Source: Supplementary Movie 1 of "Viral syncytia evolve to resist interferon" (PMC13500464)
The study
The authors infect cultured cells with vesicular stomatitis virus (VSV) whose own receptor gene is replaced by SARS-CoV-2 spike, and compare spike versions with or without interferon to study how infection spreads, including the part played by cell-cell fusion.

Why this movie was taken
It is the untreated wild-type condition in a set of four movies (wild-type or R685S spike, with or without IFN-β). Vero cells were infected at an MOI of 0.01 with replication-competent virus carrying wild-type (Wuhan-Hu-1) spike, then given fresh medium without IFN-β. Green is virus-encoded eGFP, marking cells expressing viral genes; uninfected cells are not labelled. Single panel, live imaging, 10× objective, one frame every 30 min. Recording is said to start 16 h after infection and last 20 h (Methods say 18 h); the printed clock runs from about 0.5 to 24 h. Scale bar 300 µm.

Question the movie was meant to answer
Without added interferon, how do the number, size, shape and arrangement of eGFP-positive cells or foci change over time?

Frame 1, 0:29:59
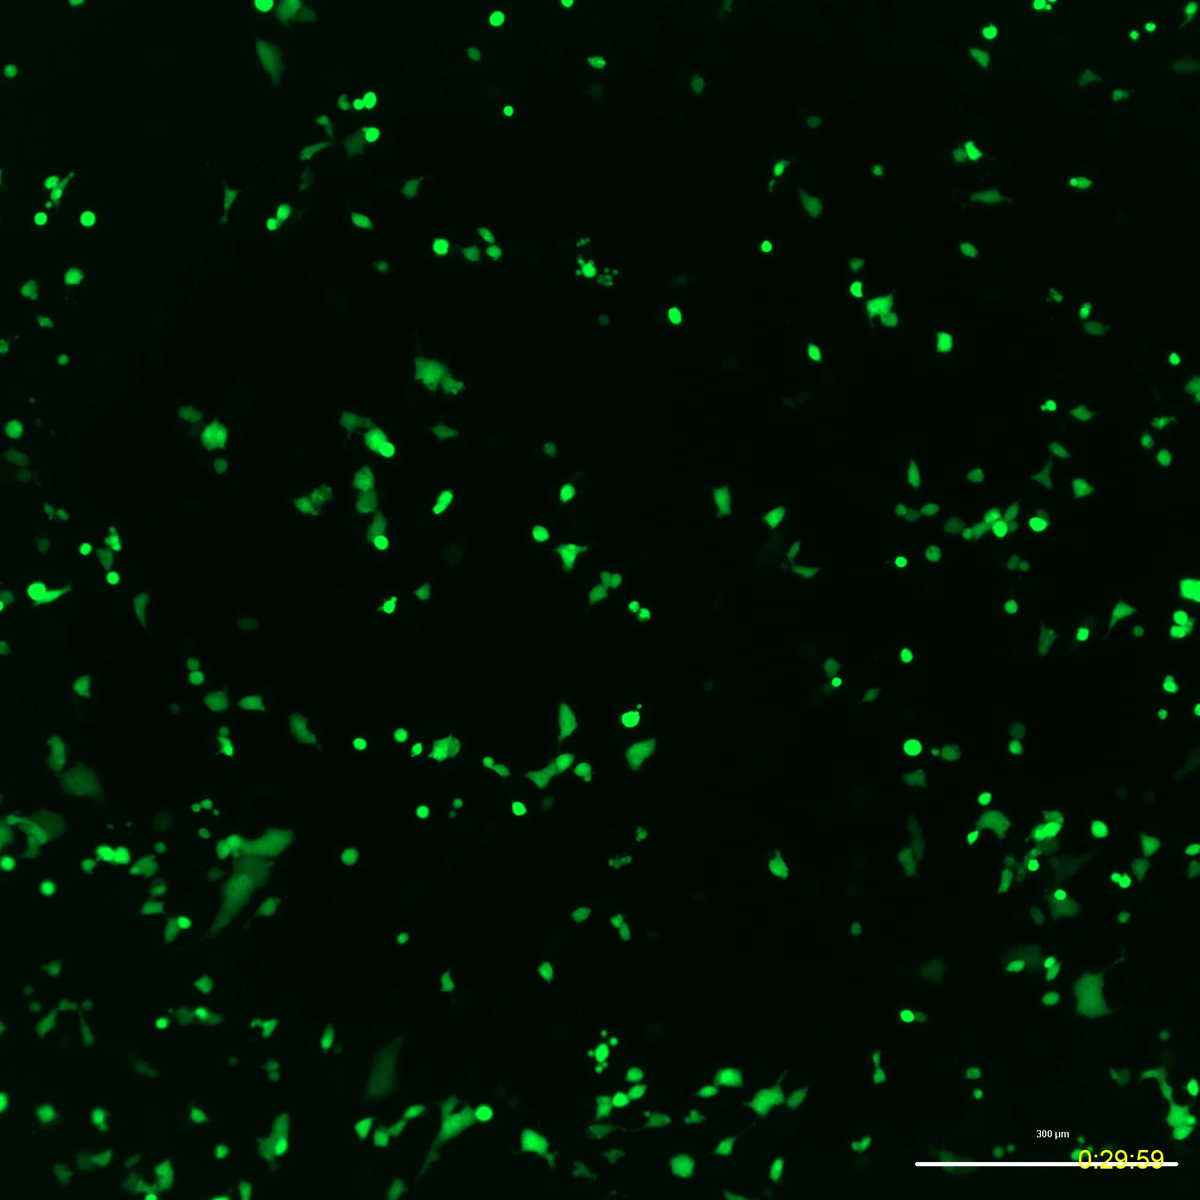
Vero monkey kidney cells are hosting a VSV that enters and buds using SARS-CoV-2 spike. Spike binds ACE2, and endosomal proteases probably complete most entry because Vero cells have little TMPRSS2. The viral polymerase then makes viral proteins and eGFP in the cytoplasm, so eGFP reports viral gene expression. Infection can spread by released virions, or directly when spike on an infected cell's surface engages ACE2 on a neighbour and fuses the two into a syncytium. Furin cutting at the S1/S2 site, intact in wild-type spike, is known to favour such fusion. Vero cells respond to interferon but cannot make type I interferon, so without added IFN-β this movie probes spread with little interferon restraint.

Infection is already established but mostly in separate cells: a few hundred eGFP-positive cells lie scattered singly or in small clusters, probably including secondary infections, given the low MOI. Dim cells may be early in expression. Many bright, compact, round cells, a few surrounded by small fragments, suggest cytopathic rounding and death, though rounding can also be mitotic. A few broad, dimmer bodies nearly 100 µm long could be early syncytia whose eGFP is diluted by fusion, but without nuclear or membrane labels, spread single cells or touching neighbours remain possible. The dark areas probably hold unlabelled, uninfected cells.

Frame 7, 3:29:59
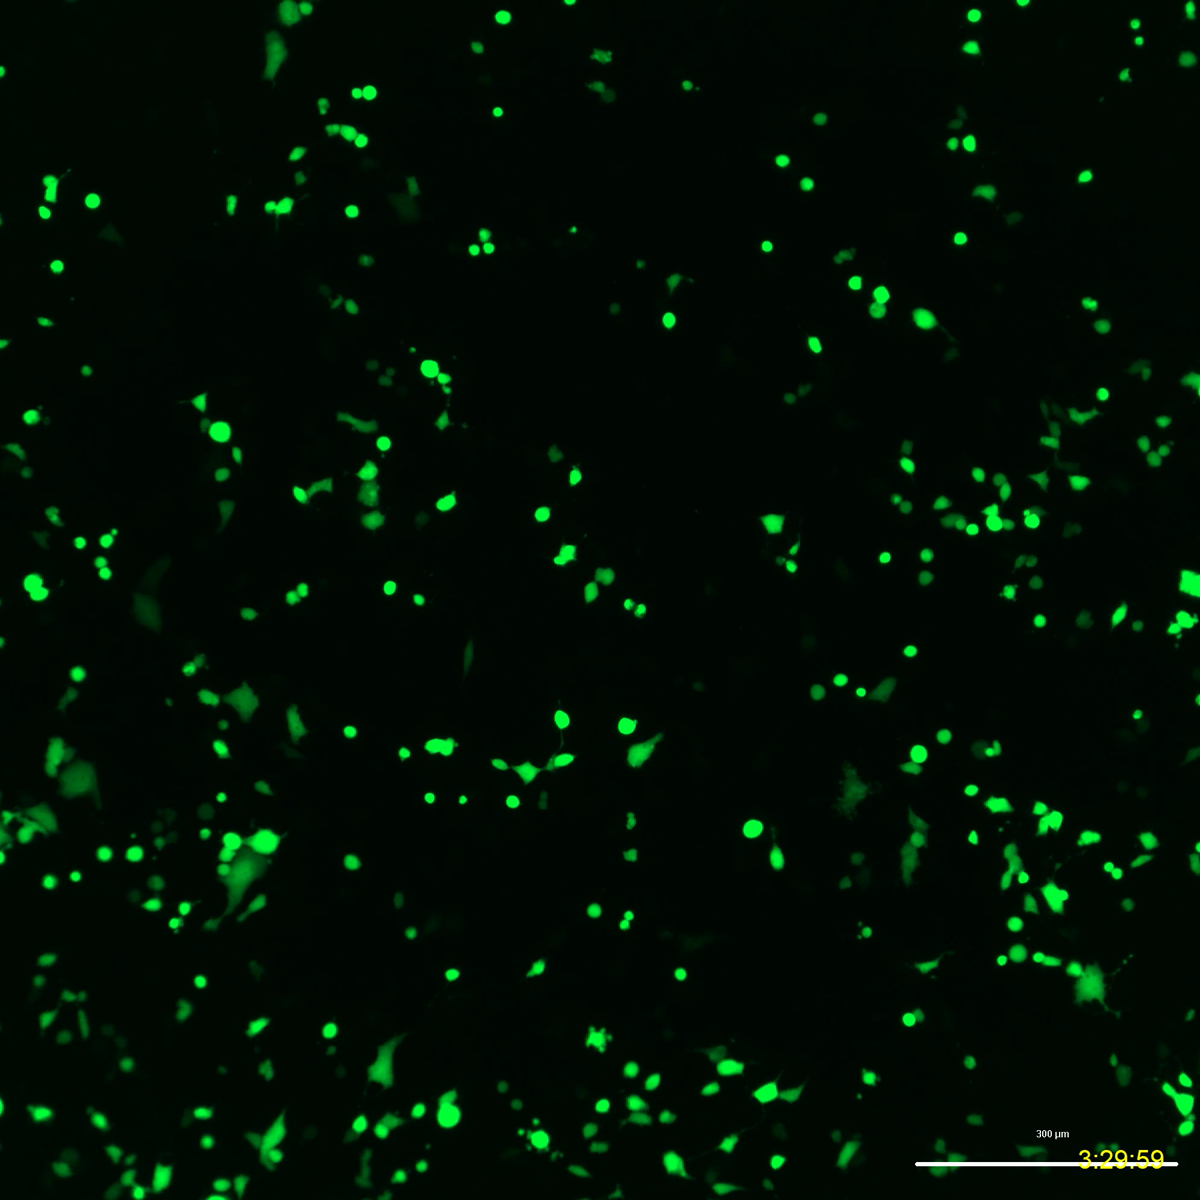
The infected population is turning over rather than expanding as a wave: infection is now killing cells about as fast as new ones switch on eGFP, so the count changes little and no large focus has formed. Spread cells steadily retract into compact, bright balls, including the irregular clusters left of centre and the upper part of the large body at lower left. VSV matrix protein is known to block host gene expression and promote rounding and apoptosis, so this is probably cytopathic. Rounding brightens a cell partly by thickening it. The fragmented cell near the top centre has almost vanished, suggesting disintegration or detachment.

Fusion is now better supported. At centre-left, a narrow infected cell became a much broader, dimmer body between two consecutive frames, as expected if its eGFP spilled into unlabelled neighbours, though abrupt flattening remains possible. That body has stayed spread. A similar broad body at upper right contracted into a bright, tailed mass, and a very dim one right of centre turned ragged within 1.5 hours, so small syncytia, if that is what these are, may either persist or collapse early.

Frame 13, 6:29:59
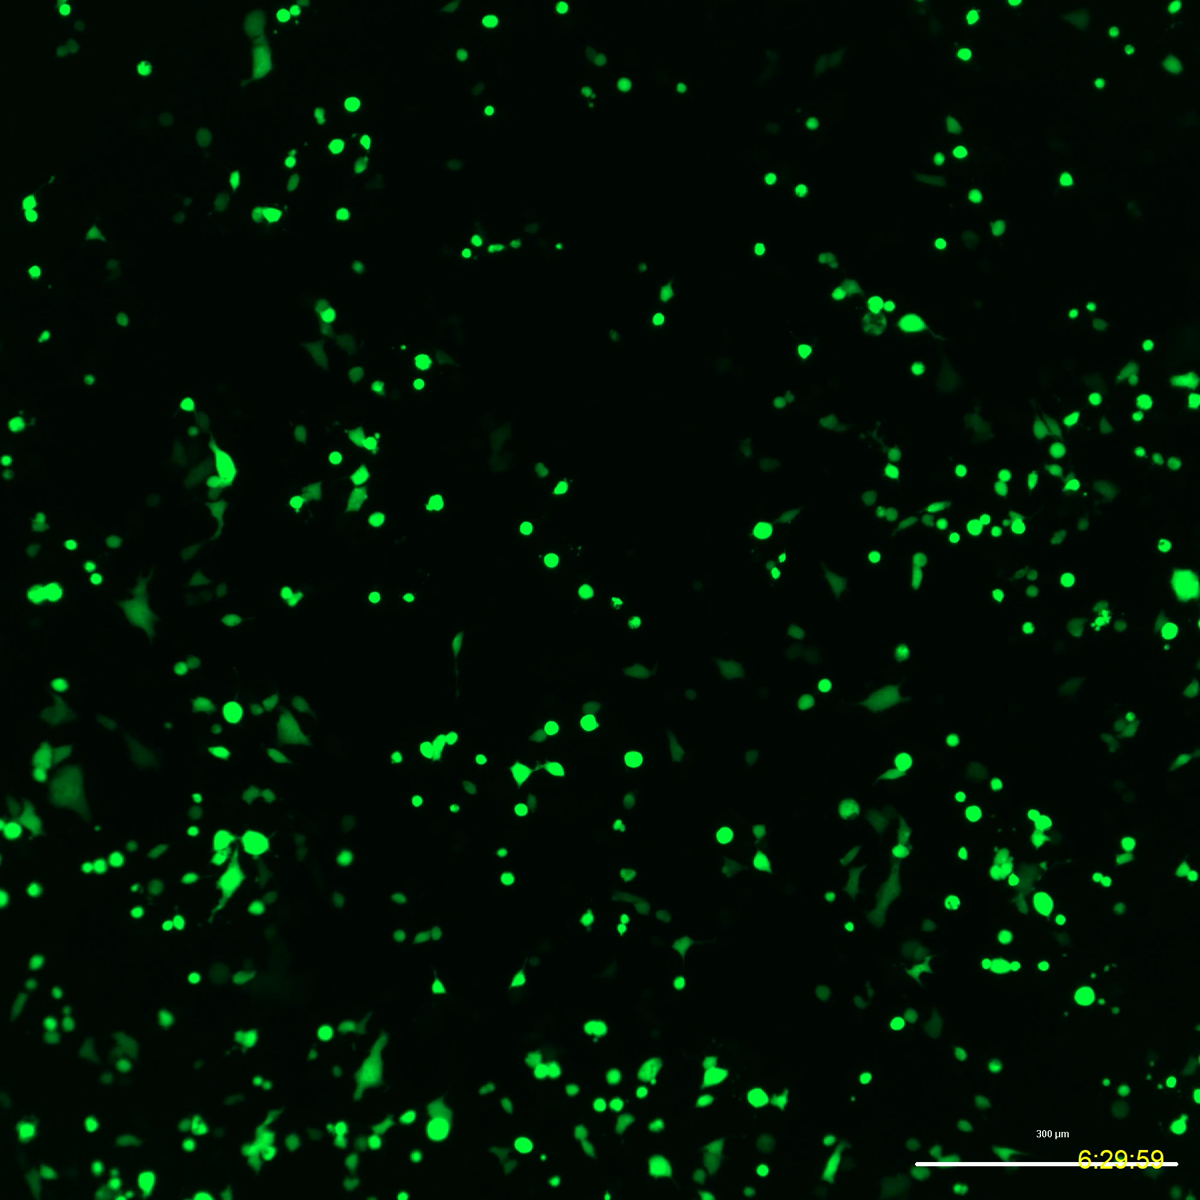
New infection now outpaces loss. Dim, spread cells have switched on eGFP in formerly dark ground near the centre and around the right-hand clusters, raising the infected count by about a third in three hours. Dim signal suggests early expression, probably from virions released hours earlier. New cells appear both beside and away from bright ones, fitting mixed local and fluid-borne spread, with still no advancing front.

Cytopathic collapse continues: the large star-shaped body at lower right retracted over about 2.5 hours into one bright ball, leaving small fragments, and a rounded cell at upper right became dim and full of dark gaps, suggesting vacuolation or breakdown. Rounding is not always terminal, however. A bright ball at left lengthened into a branched body amid newly dim neighbours, through re-spreading or possibly fusion. Right of centre, a dim body elongated beside other faint cells; fusion is plausible, but any syncytia remain small.

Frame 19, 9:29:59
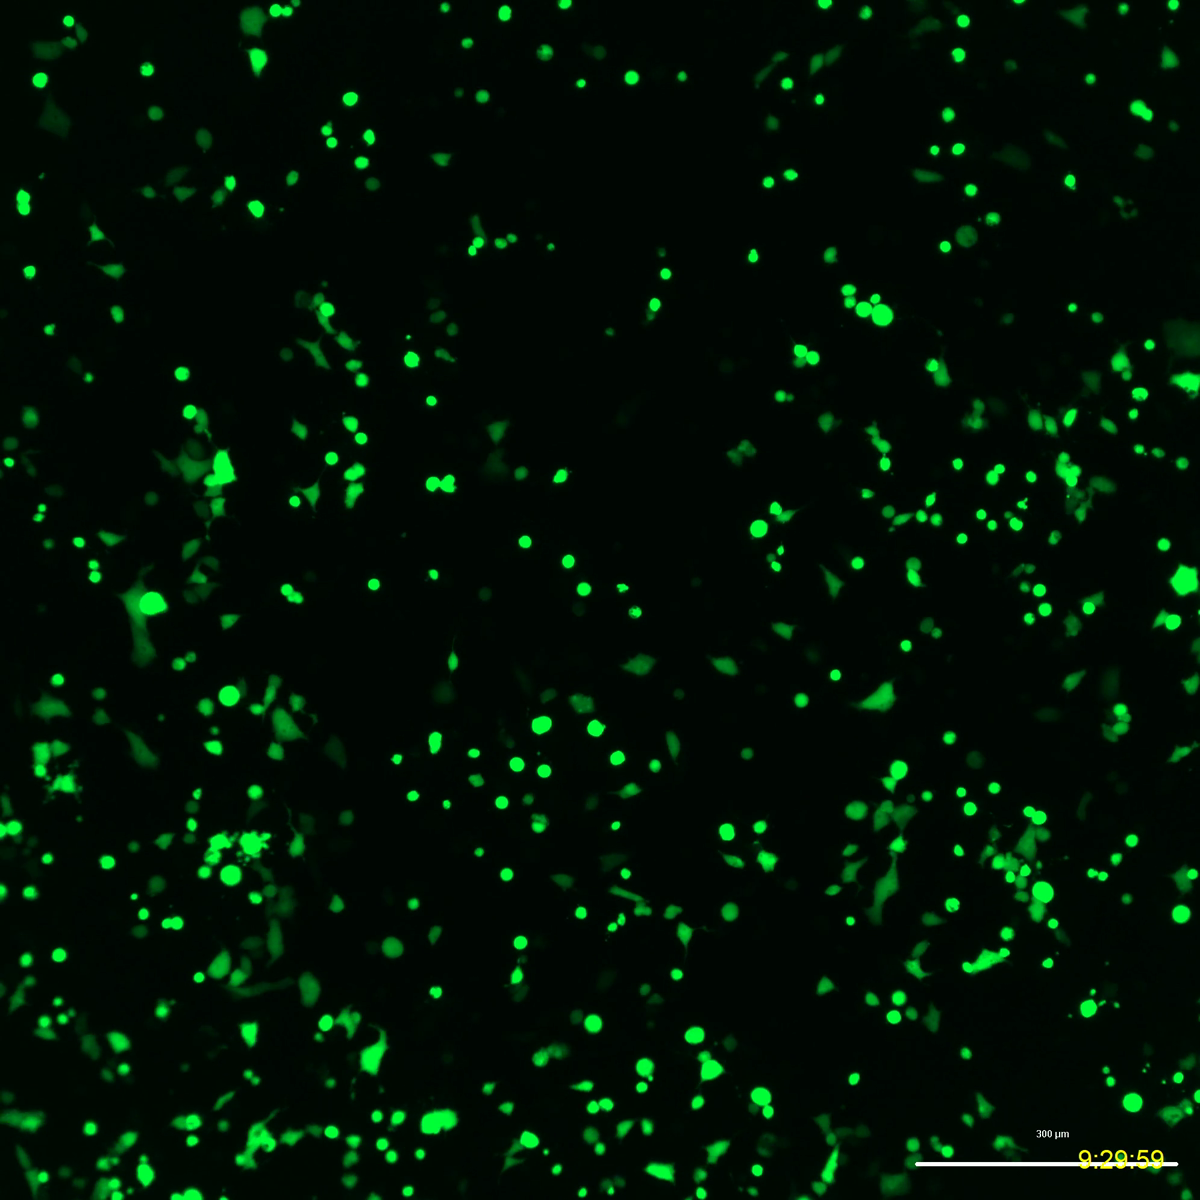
Infection keeps recruiting cells while destroying older ones, so the number of eGFP-positive cells rises only modestly and still without a front. Dim, spread cells have switched on eGFP near the centre, at lower left and along the upper right. Several cells that were faint three hours ago, such as the spindle-shaped pair just below centre, are brighter yet still spread, consistent with viral proteins accumulating before rounding.

Large infected bodies can last for hours and then fail abruptly. The broad, dim one at lower left had stayed spread since the start, yet collapsed into a ragged, bright cluster within the last half hour. The rounded group below it put out many small blebs in the same half hour, an early sign of apoptosis in other cells. At upper right, the tailed mass finished rounding and its vacuolated neighbour disappeared, probably through lysis or detachment.

At left, the broad body that arose at about 2 h gained a dim lower half within an hour, and the branched body above it now sits against a broader, dim web; fusion is plausible for both, but newly infected neighbours would look similar. A clump of bright, rounded cells about 150 µm long appeared at upper right for a single frame, so loose infected cells were probably drifting past as an aggregate.

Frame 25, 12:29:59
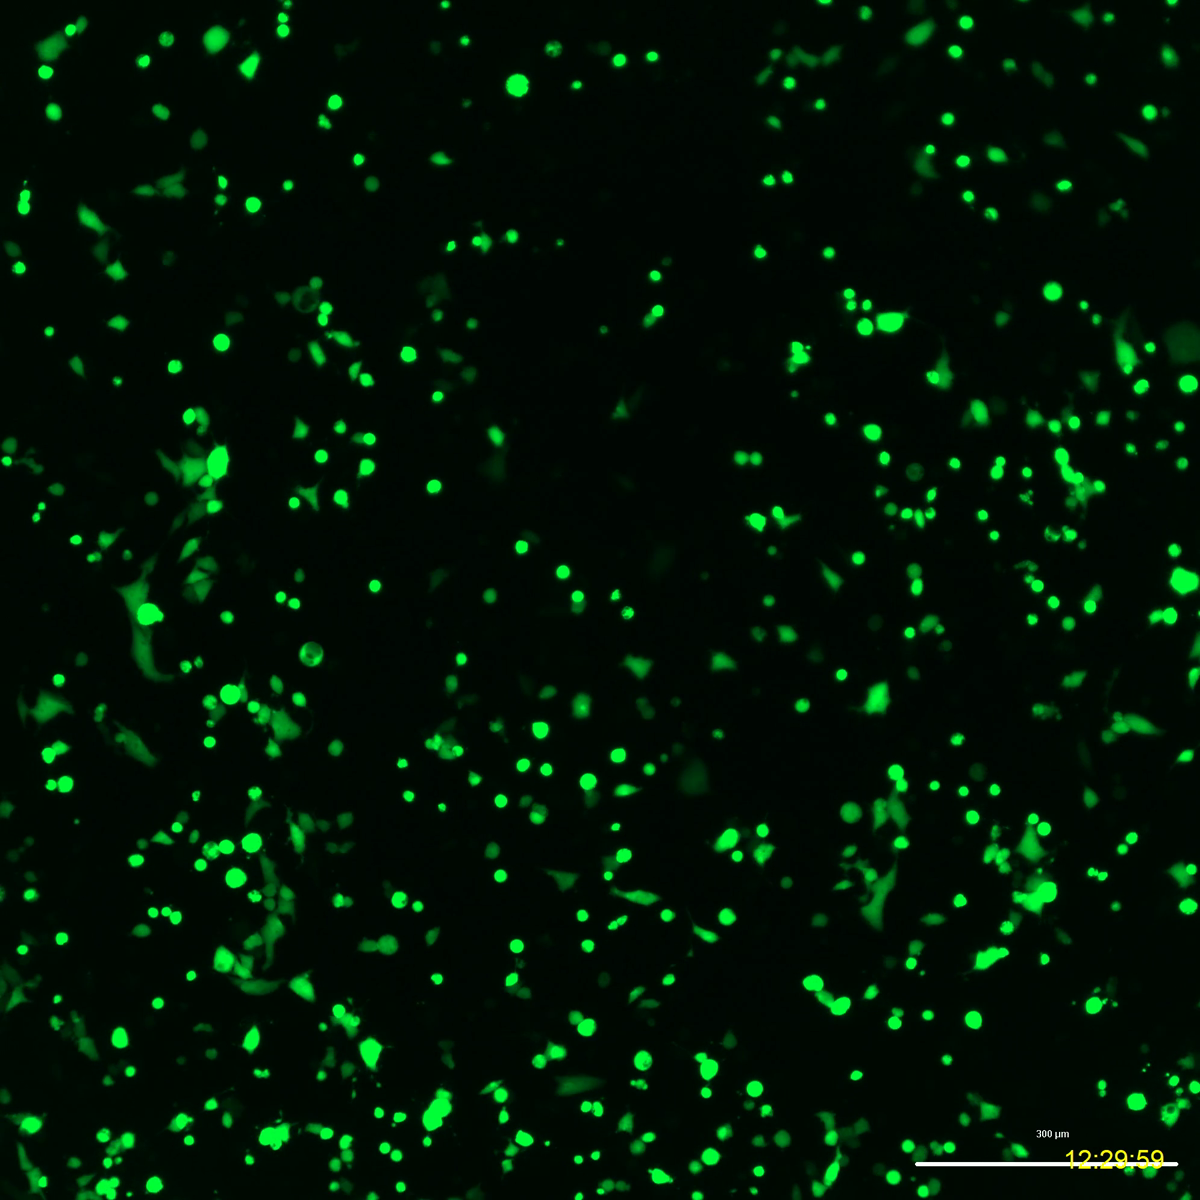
Infection is still turning cells over, with few recruits in the dark upper-centre ground and no front, but this interval gives the clearest sign of fusion so far. Below centre, at about 10.5 h, a spindle-shaped infected cell began to fade as a much broader, very faint body appeared at its lower end and persisted. Over that first hour the eGFP there spread over a wider area while its total stayed nearly constant, as expected if one cell's eGFP spilled through a fusion pore into unlabelled neighbours. Without a membrane marker, abrupt flattening or a separate new infection beside a dying cell remains possible.

Not all spread bodies die early: the broad body at left, which arose at about 2 h, has persisted and extended its lower limb, and the long body in the lower-right cluster also stayed spread.

Elsewhere, death continues. At lower left, the blebs on the rounded group were gone by the next frame while the cells themselves remained, so blebbing had not yet dismantled them. Large bright balls turned up abruptly in empty ground, some gone by the next frame, so they are probably detached infected cells or collapsed syncytia drifting past, not new infections.

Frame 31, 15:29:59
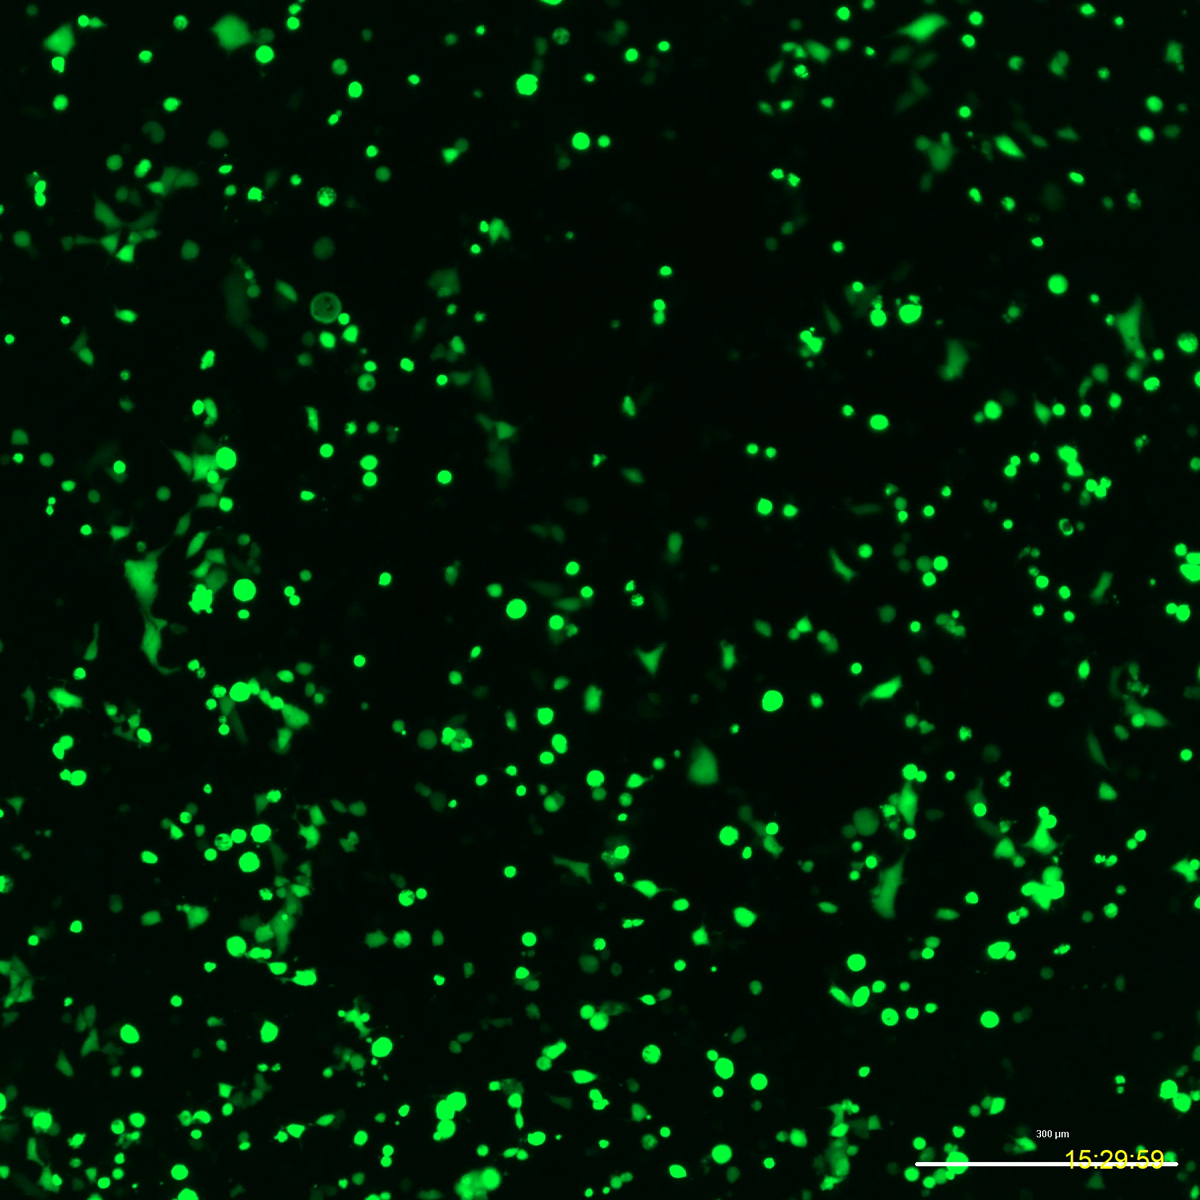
Infection is now reaching cells in the sparsest ground, still as scattered recruits rather than a front. Dim, spread cells have switched on eGFP around the centre and just above it, and at upper left a faint web of touching cells has lit up, so the infected count rises again modestly. Neighbour-to-neighbour infection and small-scale fusion would both produce such a web.

The long-lived body at left may have fused again. Near 13 h, its narrow upper arm broadened within half an hour into a wide, dimmer sheet, with its eGFP-positive area growing by about half, and then slowly contracted and brightened. Taking in an unlabelled neighbour would do this, as would rapid spreading.

The very faint broad body below centre has also brightened and become more compact. It is therefore probably living cytoplasm still making eGFP, whether a small syncytium or one late-infected cell; fusion dilution alone would not brighten it.

The bright ball attached to the left body moved off and became lobed while the body stayed spread, so it was probably a separate dying cell. Elsewhere, cytopathic collapse continues: the lower-left chain shortened, and its spread lower cell retracted into compact pieces within the last half hour. A hollow, ring-like cell at upper left suggests extensive vacuolation before lysis.

